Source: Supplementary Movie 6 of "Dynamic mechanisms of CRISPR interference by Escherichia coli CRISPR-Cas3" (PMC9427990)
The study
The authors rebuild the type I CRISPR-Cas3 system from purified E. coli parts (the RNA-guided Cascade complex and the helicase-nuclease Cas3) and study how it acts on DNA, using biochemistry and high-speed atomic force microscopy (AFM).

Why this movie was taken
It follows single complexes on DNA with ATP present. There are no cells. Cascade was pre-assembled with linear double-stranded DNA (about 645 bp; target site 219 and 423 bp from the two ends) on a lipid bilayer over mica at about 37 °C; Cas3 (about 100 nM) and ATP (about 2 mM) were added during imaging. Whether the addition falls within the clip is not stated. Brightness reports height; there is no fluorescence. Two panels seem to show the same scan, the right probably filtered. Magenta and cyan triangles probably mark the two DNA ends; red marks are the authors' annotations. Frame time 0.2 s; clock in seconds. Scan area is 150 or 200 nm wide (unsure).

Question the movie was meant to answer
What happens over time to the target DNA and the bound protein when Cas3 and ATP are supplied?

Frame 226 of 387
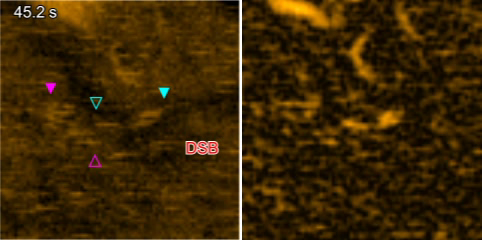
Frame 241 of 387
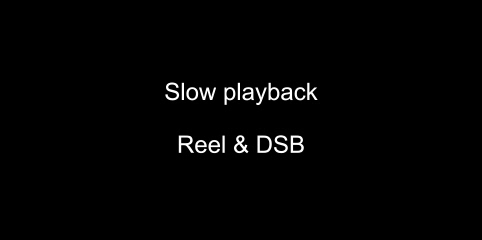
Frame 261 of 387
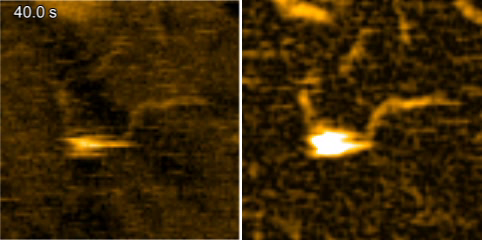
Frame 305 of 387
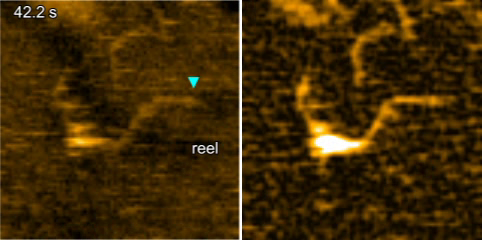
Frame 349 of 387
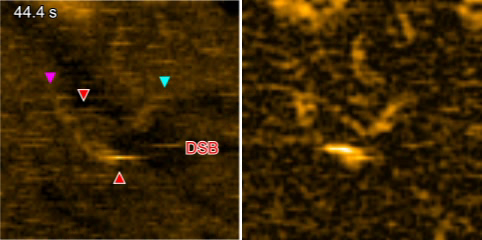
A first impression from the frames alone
The new end of the arched fragment lies beyond the protein, as if a stored loop was released by a cut on the reeled side. Seen: at 44.4 s the freed arched fragment is a V or hook whose inner limb points away from its outer end and toward the mobile arm. It looks clearly longer than the stub at 43.8 s. The mobile arm still leads to the protein. The authors' red triangles put one new end on the inner limb side and the other by the protein. Inference: the extra limb was probably hidden at or looped by the protein, and the cut lay between that loop and the Cascade-bound site, leaving the protein on the unreeled arm. This would support Cas3 pulling DNA while staying with Cascade. The summary raises release of a loop; the new points are the limb's geometry and which fragment keeps the protein. Unfolding or re-adsorption could look similar.

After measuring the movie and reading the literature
Freed DNA piece shows no large stored loop
In one filmed molecule, the DNA piece freed by the CRISPR-Cas3 complex shows a faint extra limb, but the piece is about as long as the pulled-in arm measured to the middle of the protein, so the limb is most simply DNA that had been covered by protein rather than a large stored loop set free.

Neither the place of the cut nor the identity of the new limb could be tested: the ends are unlabelled and this is one break in one molecule. What follows separates what is seen from what is inferred.

Cascade holds the target site, Cas3 pulls in the longer DNA arm, and the DNA then breaks. The reader saw that the freed piece of the pulled arm is a hook with a limb not visible before, and proposed that a stored loop had been let go by a cut on the reeled side, leaving the protein on the other arm.

The limb is probably real but faint. Averaging the three raw scans at 44.2-44.6 s gives a ridge above background (p about 0.01, position chosen by eye); one more scan weakens it to p=0.07; nothing is there before the break, and it is plain from 45.6 s. The striking V in the right panel deserves caution, because that panel mixes the previous, same and next scans with weights 1.20, 0.78 and 0.38, consistent with the authors' filter.

A large loop does not fit. To the edge of the bright body the stub is 35-41 nm; to its centre, 52-62 nm (mean 55, five frames). The freed fragment is 52-67 nm (mean 58, six frames). The limb is thus about as long as the DNA hidden beneath the protein. Against this, the V frame alone, 66.5 nm, exceeds every to-centre stub, so a release of up to about 15 nm remains possible. The authors' plot shows no step up at the break: roughly 62-84 nm while reeled, 58-70 nm after, from 120-130 nm before reeling. Movie 7 shows no gain either (62-63 nm, then 56-66 nm), making 2 of 2 molecules traced. Movie 5 I could not trace; its plot drifts slightly upward afterwards. The body does not grow while DNA is taken in, a weak test. About 60 nm of arm is not seen again as duplex; its fate is unknown.

The remaining claims are already in the paper. The body stays with the short, unreeled arm for about half a second and then leaves. Supplementary Fig. 20 draws exactly this, Supplementary Fig. 19 shows protein left on short DNA, and the text places cutting upstream of the target with Cas3 held by Cascade. A review describes single-stranded loops made by Cas3 tethered to Cascade.

Verdict: most simply, previously covered DNA after a cut at the protein's reeled side (about 65%, inference). Higher-resolution repeats with labelled ends would be needed.

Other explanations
1. Release of a substantial stored duplex loop (the reader's idea): about 8%. For: a limb appears; the V frame is 9 nm longer than the frame before. Against: no large gain in 2 of 2 traced molecules, no step in the authors' trace, no extra body volume. The reader's refutation test, 'contour equals the stub within error', is met to the protein centre but not to the protein edge. A release up to about 15 nm (longest fragment 66.5 minus shortest to-centre stub 51.6 nm) is not excluded and is counted under the novel case.
2. Motion blur or filter ghost as the whole cause of the V: about 8%. For: the right panel mixes three scans, raw limb weak, p=0.07 with frame 224. Against: present in the raw mean of 221-223, and the fragment keeps an inner limb to 47.6 s.
3. Re-adsorption or straightening, with the cut elsewhere: about 12%. It fits equal lengths and cannot be separated here.
4. Small loop of 15 nm or less: about 7%.

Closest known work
PMC9427990 (source, opened) is nearest: same geometry drawn, protein on the unreeled arm, break upstream of target, lengths plotted. Left as new: only the point that the freed limb matches the covered part of the stub, a re-measurement rather than a finding. PMC10011333 (review, opened): Cas3 generates single-stranded loops in the target strand if it remains with Cascade, citing Loeff 2018 (not found in the open collection, not read). Same: tethered reeling with a loop; differs: single-stranded, not a freed duplex limb. PMC3999857 (opened in excerpts): Pif1 reels in a single strand and extrudes a loop; no cutting. PMC6441324 and PMC4636941 (tried, not available). PMC5681550 (Cas9 HS-AFM; abstract opening only).

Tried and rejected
Large stored loop: disfavoured by lengths in 2 of 2 traced molecules and by a body that does not grow. Pure filter ghost: disfavoured, not excluded, by the raw ridge test and persistence. Limb in Movie 7: looked for, not seen. Movie 5 tracing abandoned as too noisy. First script failed on a missing module and was rerun. Literature searches returned no closer paper than the source.

